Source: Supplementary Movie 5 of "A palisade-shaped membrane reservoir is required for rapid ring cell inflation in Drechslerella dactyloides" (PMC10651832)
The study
This fungus makes constricting rings, trapping devices for nematodes. Each ring grows from a hypha and has three ring cells around an open lumen, plus two stalk cells. The authors study how ring cells mature and what membrane-building materials and vesicle fusion do in ring function. They use microscopy, inhibitors, and deletion of vesicle-fusion genes, including DdSnc1 and DdSnc2.

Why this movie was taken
It is the wild-type film in a set of three; the others show a DdSnc1 deletion mutant and its complemented strain. It shows live wild-type hyphae and rings with a nematode (Caenorhabditis elegans is the species used in the study). It appears to be transmitted light in a single panel, with no fluorescent marker described, so the faint colour tints should not be read as a reporter. Rings may be seen from the side or obliquely. Frame interval and total duration are not stated, no clock or scale bar is visible in the frames supplied, and many frames are repeats.

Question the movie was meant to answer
How do a nematode and a wild-type ring behave when they meet, and does the ring change?

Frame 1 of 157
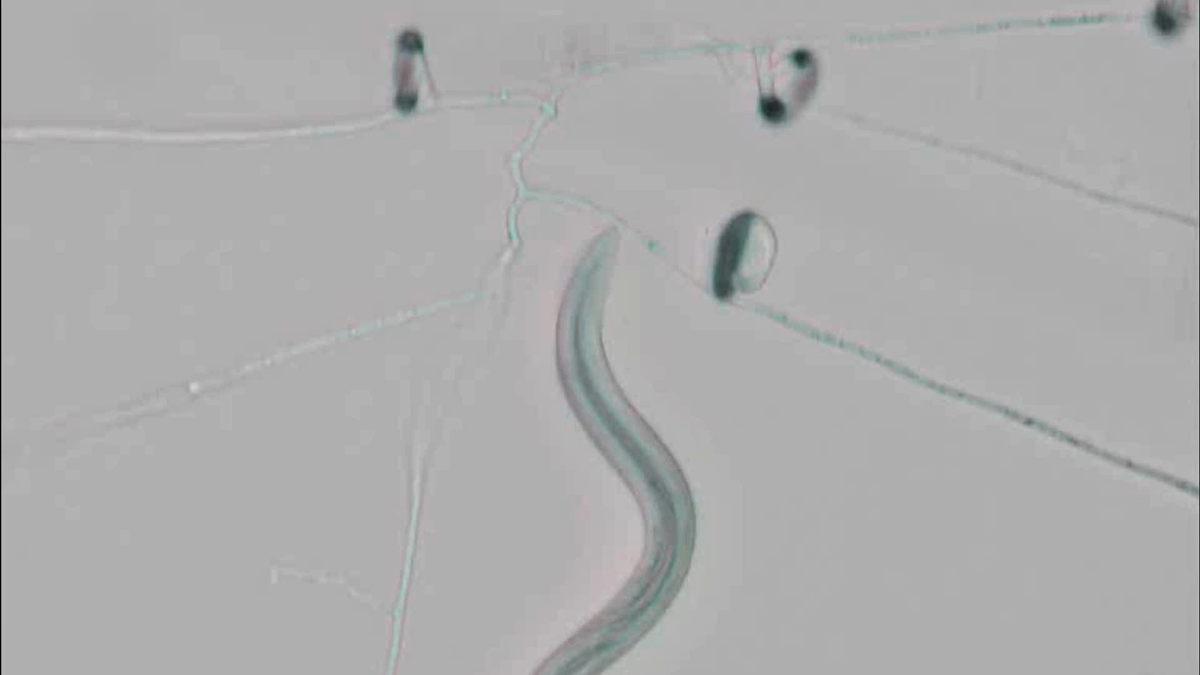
The fungus has set out constricting rings along its hyphae, and a nematode is moving among them, apparently uncaught. Each trap is three curved ring cells around an open lumen, held off the hypha by two stalk cells. In work on this and related fungi, a worm pushing against the inner face of a ring triggers signalling, probably involving G proteins and calcium, and the ring cells take up water and swell inward within about a second, clamping the prey. Such swelling needs extra surface quickly: the pre-folded inner wall can unfold, but plasma membrane stretches very little, so stored membrane must be added, presumably by vesicle fusion. Snc1-type proteins are vesicle SNAREs that drive such fusion, so this wild-type film sets the standard for the DdSnc1 mutant.

Several rings here stand side-on or tilted, with dense, dark cells at their ends, as expected of uninflated cells packed with contents. The ring nearest the worm shows a dark arc beside a clear area with a thin outline; this is probably the open lumen seen obliquely, though a swollen, diluted ring cell could look similar. The worm's tapered end, probably its head, lies at the hypha carrying this ring, but has not entered the lumen. Its smooth body bend suggests normal crawling.

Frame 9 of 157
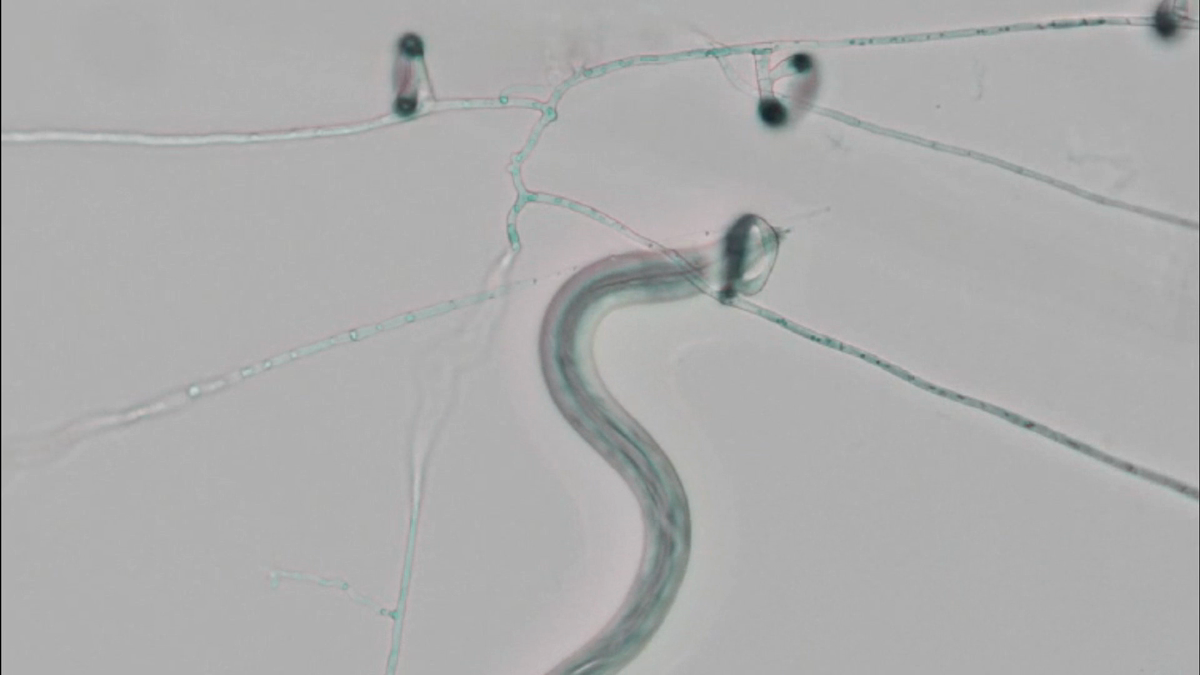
The worm has crawled to the nearest ring and appears to be pushing its front end into the lumen, but the ring shows no clear inflation yet. Its front end turned sharply toward the trap while the bends behind stayed almost in place, as in normal crawling, where the body follows the head along one track. This makes head-first entry likely. A fine point then appeared at the ring's far edge, drawing the thin outline into a corner. It is probably the snout, which supports reading the clear area as lumen; that area was there before contact, so it is not a response.

The ring's dark cell body keeps much the same width and density, with no obvious swelling or dilution. Contact may be too slight or too recent to trigger signalling, water entry and vesicle fusion. Worm and ring then hold still, but repeated frames could explain the pause, so it does not yet show capture.

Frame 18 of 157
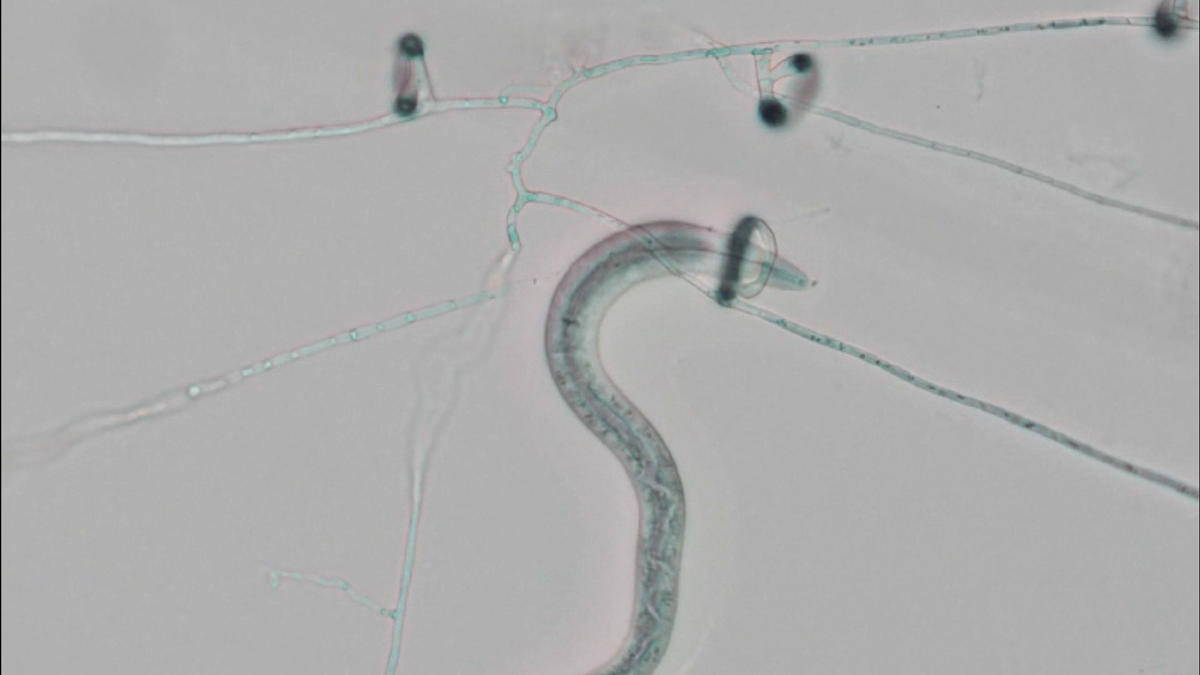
The nematode has pushed its front end past the ring, very probably through the lumen, and the ring still shows no clear inflation. The pointed snout and tapered head emerge beyond the far rim while the neck remains behind the dark ring cells. Internal landmarks in the mid-body also shift toward the trap, so the worm is driving forward, not just stretching its head. The far rim has rounded out again, which supports the earlier reading that the snout caused the corner there.

The head then swings sideways while the body behind barely advances. This could be ordinary head searching, or the ring meeting a thickening neck and resisting it. The narrow part past the ring fits normal head taper, so it is not evidence of squeezing. The dark cells have not visibly swollen or cleared, but friction along their inner faces is probably growing, the stimulus thought to trigger inflation in these fungi.

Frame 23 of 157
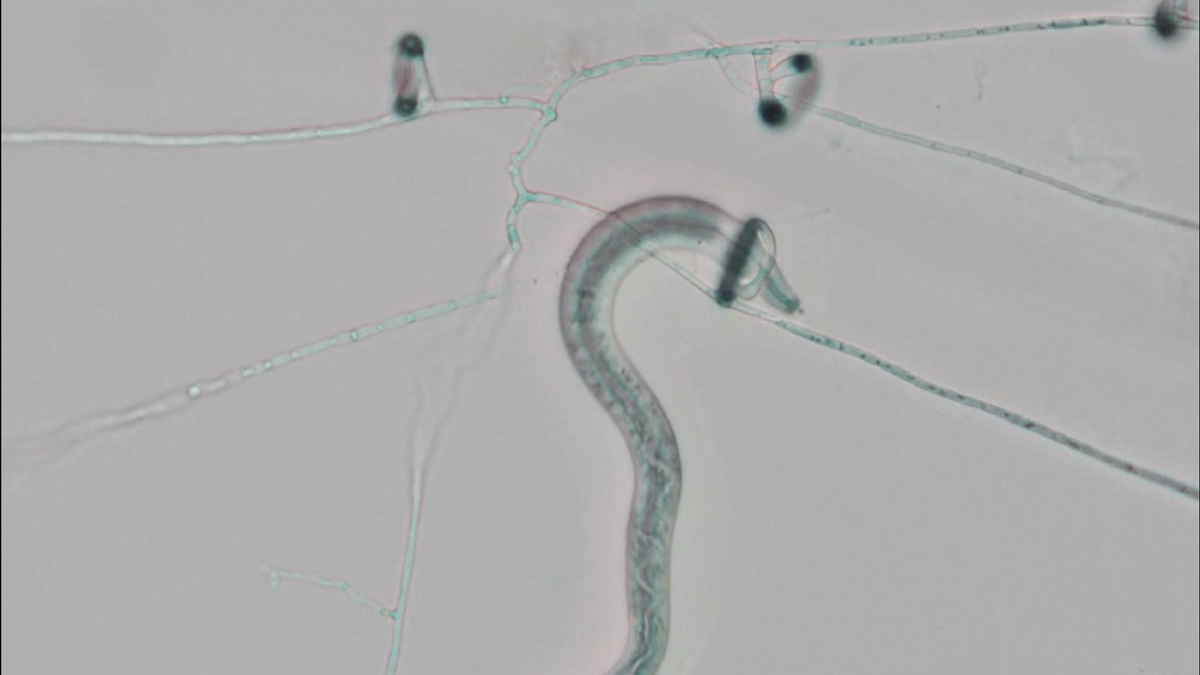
The nematode bends its head sharply toward the supporting hypha and partly back, without gaining measurable ground through the ring. The length of head beyond the dark band is about the same as before, and so is the distance from the band to a dark transverse mark in the trunk. That mark has granular contents behind it, so it is probably the rear bulb of the pharynx where the gut begins. It moves along with the body as the bend before the trap rises higher, so the trunk's effort here goes into arching and turning rather than advance.

This need not mean the neck is wedged. Clear slivers of open lumen still show beside the neck, and a worm redirecting its head would pause in the same way; light resistance at the rim remains possible.

The ring tilts slightly with the worm, as a trap held by short stalk cells might under sideways load, but its dark cells keep their width and density. Inflation is thus still not evident. Rubbing on the inner faces probably supplies the trigger, while membrane for expansion would remain in reserve.

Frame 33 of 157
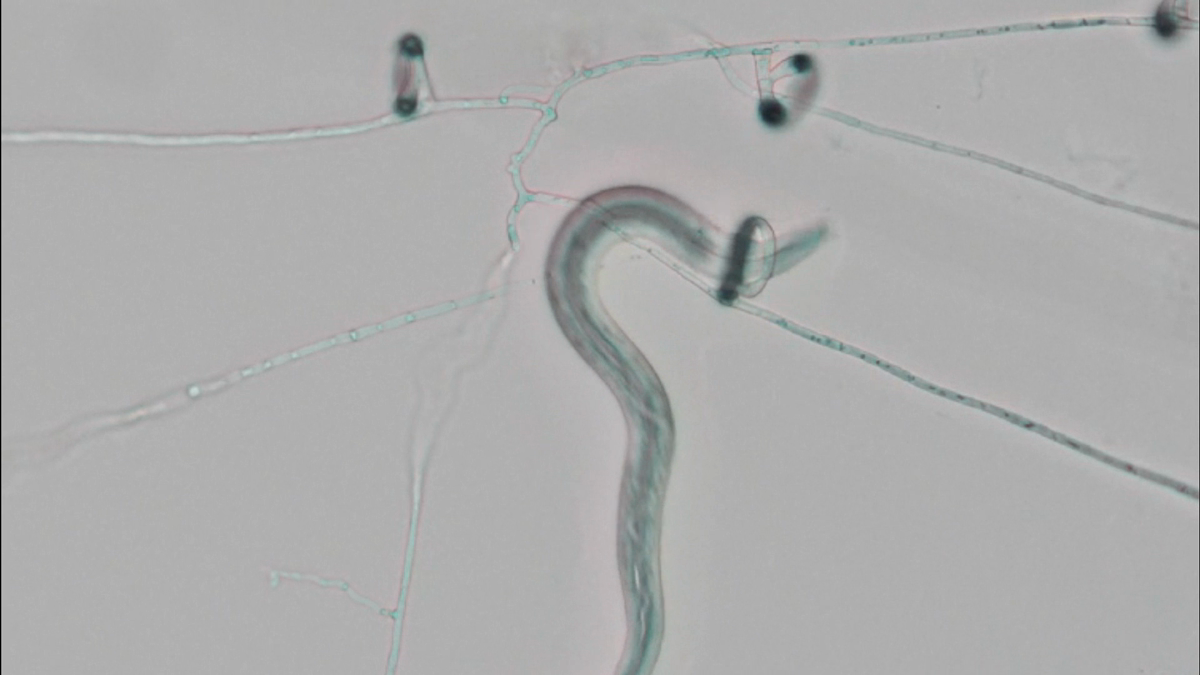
The nematode reverses its head bend, swings its head from beside the hypha to the opposite side, and slides farther through the ring, which stays uninflated. The head first uncurls slightly, then blurs as it moves, and ends pointing away from the hypha. Muscles on the other side of the head and neck have probably taken over, as in search or escape movements. The head stays slightly defocused and the trunk's internal texture changes, so some rolling or tilting in depth is likely.

About a quarter more head shows beyond the ring, measured along its curve, while the trunk between the ring and the pharynx's probable rear bulb shortens by about the same amount. The gain is therefore probably real advance, not just straightening, and the neck still fits loosely enough to slide and pivot.

The ring only tilts slightly more upright about its attachment, and its cells stay narrow and dense, with the lumen outline still clear. Touch and rubbing have therefore not yet produced visible swelling. Triggering may need stronger or longer pressure, or signalling may already be under way unseen.

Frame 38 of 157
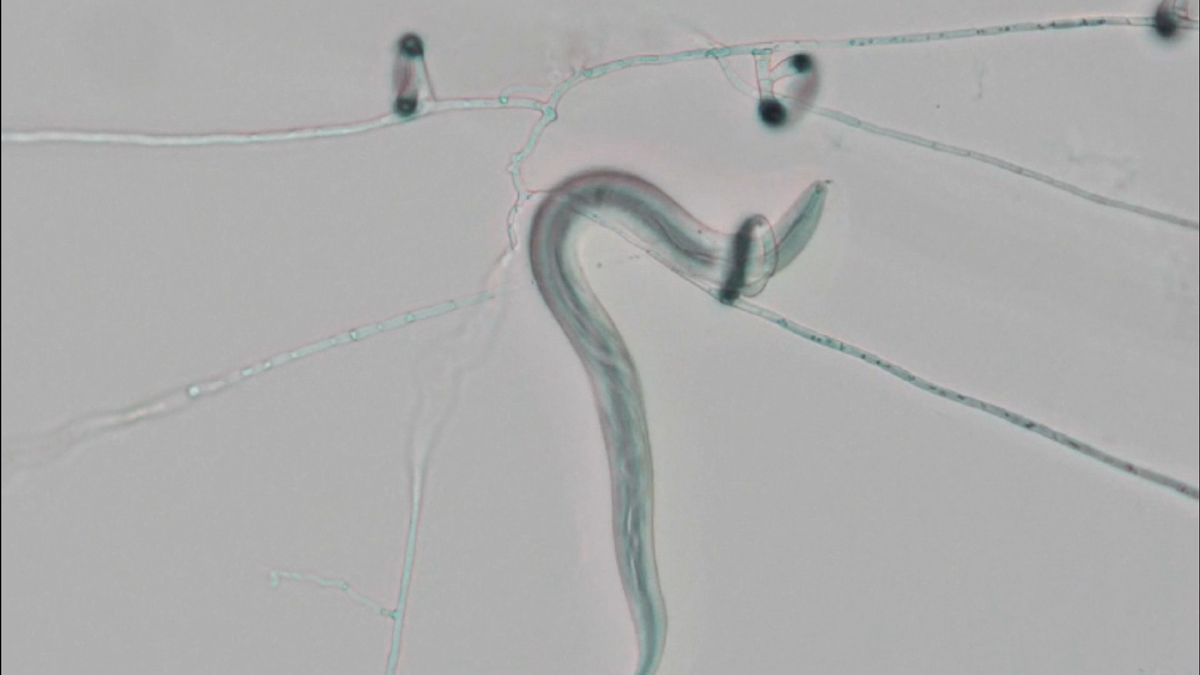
The nematode keeps pushing into the ring and gains ground again, while the ring stays uninflated. Its head swings farther from the hypha and sharpens to a pointed tip, with about a quarter more length beyond the trap than before; return toward the focal plane adds a little to this. The advance shows behind the ring too: the dark mark in the trunk, probably the rear bulb of the pharynx, comes nearer to the ring by a similar distance. What passes through the lumen is therefore the pharyngeal part of the worm, whose lumen shows as a fine dark line in the head.

The rear of the trunk straightens as the tapering tail end comes forward, and the bend before the trap bulges outward. Part of the body-wall muscle thrust moves the worm and part is taken up as bending, which suggests the ring now offers some resistance as a wider neck reaches it.

The ring cells remain narrow and dense, with no sign of the water uptake that would swell and dilute them. The trigger threshold has probably not been reached, or early signalling is invisible here.

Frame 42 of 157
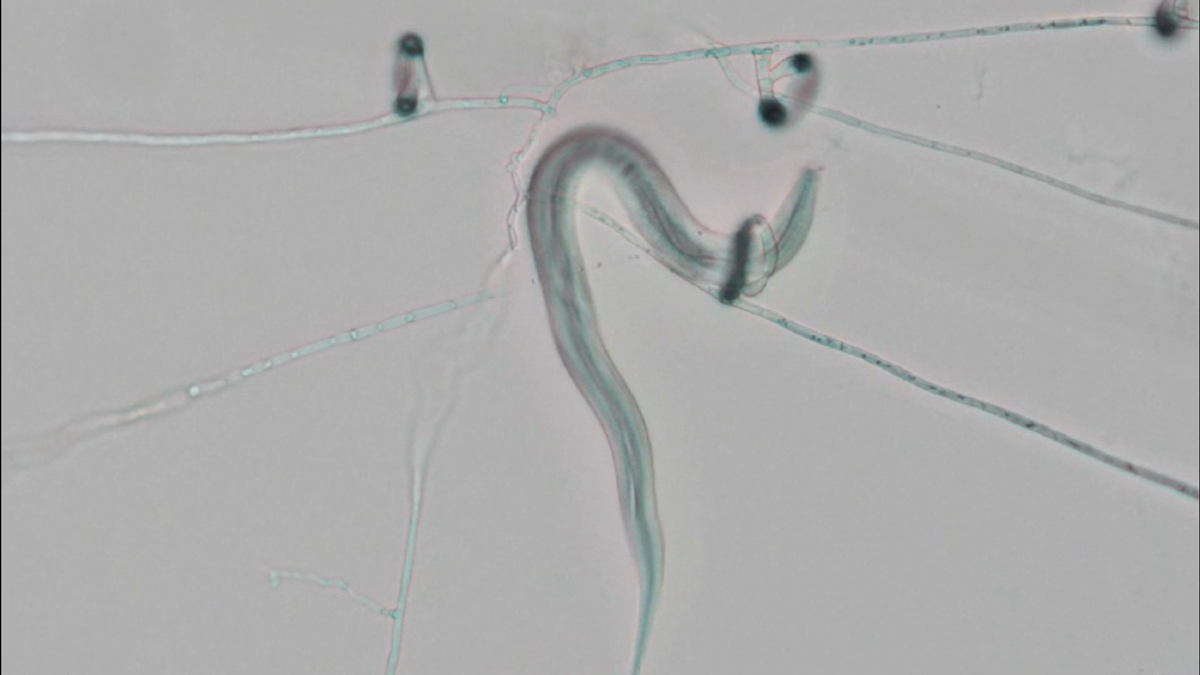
The nematode keeps driving its trunk toward the ring, but its front end gains only a little, so most of the thrust now goes into buckling the body. The tapering tail slides forward and the dark mark in the trunk, probably the pharynx's rear bulb, moves over the bend onto the limb leading to the trap. Along the body, however, the mark comes only slightly nearer the ring and the head lengthens only slightly beyond it. The bend before the trap therefore rises into a taller, tighter arch. A nearly stalled neck ahead of a still-moving trunk suggests that the thickening neck is meeting resistance in the lumen. Normal crawling would have carried the front forward along with the tail.

The head only curls slightly more upright, so its muscles are still working and it is not paralysed.

The ring cells stay narrow and dense, the lumen outline is unchanged, and the trap does not shift on its stalk. Sustained pressure on the inner faces has thus produced no visible swelling. The resting lumen's size alone could be holding the worm, with the membrane reserve probably still unused.

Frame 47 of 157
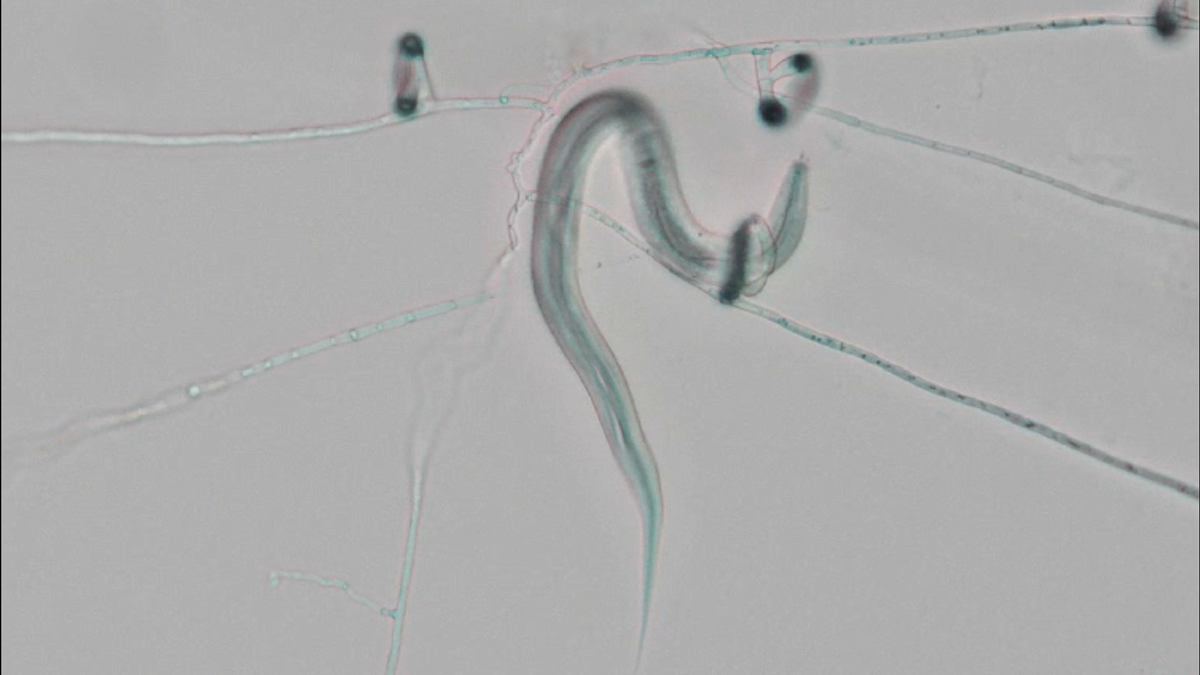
The nematode's front half is now stalled at the ring while its rear keeps pushing, so the trunk folds up behind the trap instead of passing through it. The tail slides forward until its fine tip comes into view, but the pharynx's probable rear bulb stays at the same distance from the ring along the body and the head projects hardly any farther. That dark mark mainly swings sideways, with the stretch between it and the ring steepening rather than shortening. The extra body length goes into a taller, tighter arch, whose blurred crest suggests it is also lifting out of the focal plane. Active muscle bending probably adds to this buckling, since the head also curls more upright.

The ring's dark cells and lumen outline do not visibly change, and its attachment does not shift. The trap therefore resists the thrust while still uninflated, and the push has set off no visible water uptake or membrane expansion. Resistance at the resting lumen remains the simplest explanation for the stall.

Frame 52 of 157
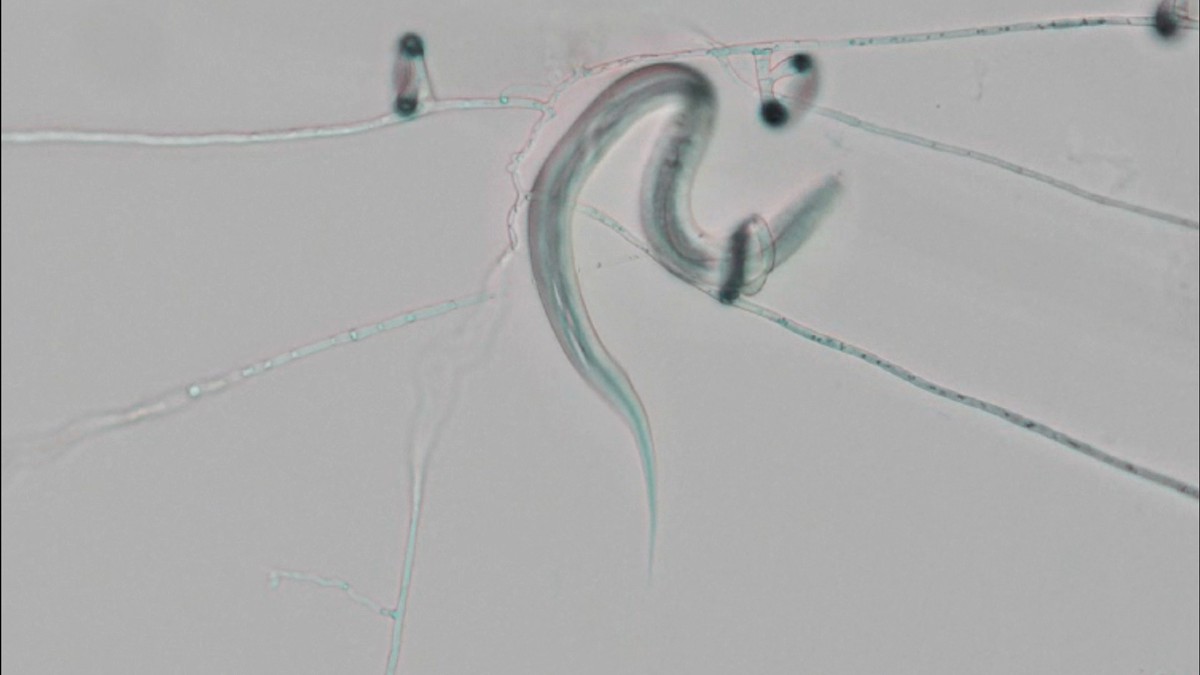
The nematode is still driving its rear toward the trap, but its neck stays stalled, so the trunk folds more tightly instead of passing through. The whole tail tip slides forward into view, while the pharynx's probable rear bulb remains at an unchanged distance behind the ring and no extra head length emerges. The added length pushes the arch's crest over toward the neighbouring trap, and the stretch between crest and ring bows into a sharper S. The thrust is probably now loading the ring sideways as well as along the body.

The head swings back toward the hypha, straightening and blurring as it tilts out of focus. Its muscles therefore still work beyond the ring, so the neck is held but not immobilised.

The dark ring cells keep their width and density and the attachment does not shift, so no water-driven swelling is evident. The thin outlines beyond them also persist, crossing the neck as curved double edges with a lobe at the base. They probably include the walls of the far, clear-looking ring cells as well as the lumen's edge.

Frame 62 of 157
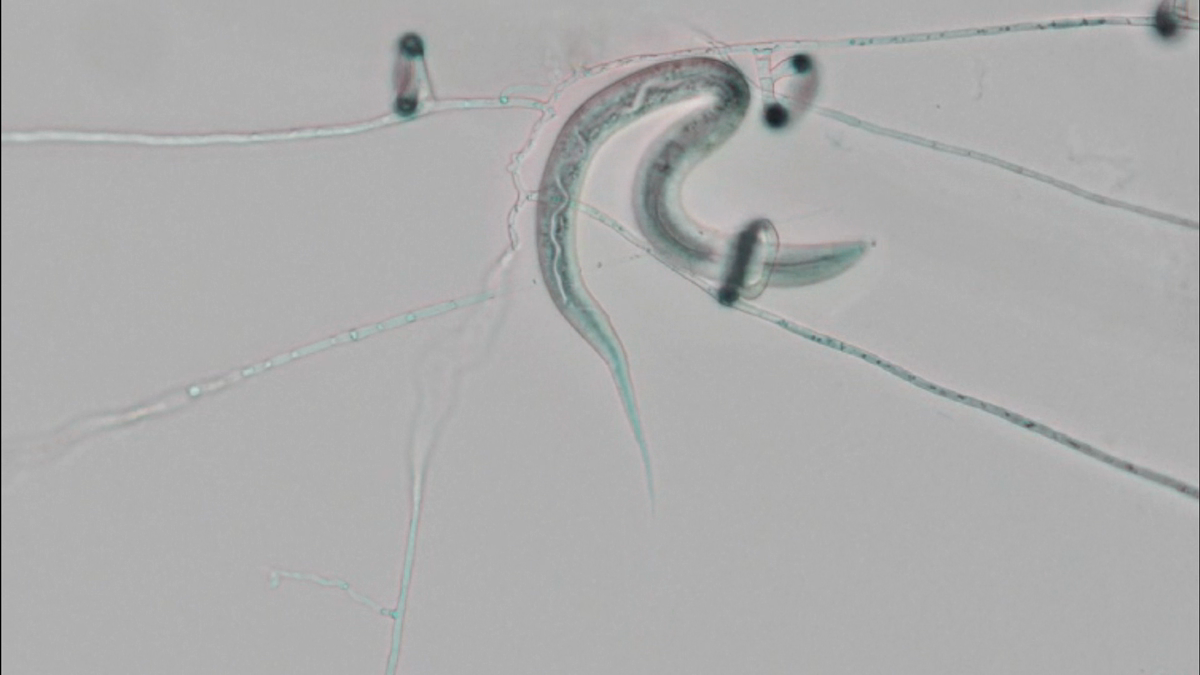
The nematode makes one more push from the rear, then its trunk nearly stops while its head keeps searching beyond the ring. The tail slides forward first, forcing the arch's crest toward the neighbouring trap, yet no extra head emerges. The head then swings down toward the hypha and sharpens into a curved, tapered tip while the tail stays put. This pause is therefore real rather than a repeated frame, and head muscles can act without trunk thrust.

A fine dark line, probably the pharyngeal lumen, now runs along the head, strengthening its identification. A wavy line, probably the gut lumen, also appears in the trunk. Rolling or refocusing likely reveals it, though compression could add to its waviness.

The ring leans slightly with the head, and its dark band looks marginally broader. The cells remain dense and their outlines are largely unchanged, so tilt or focus explains this better than water uptake. The neck remains held without demonstrable inflation.

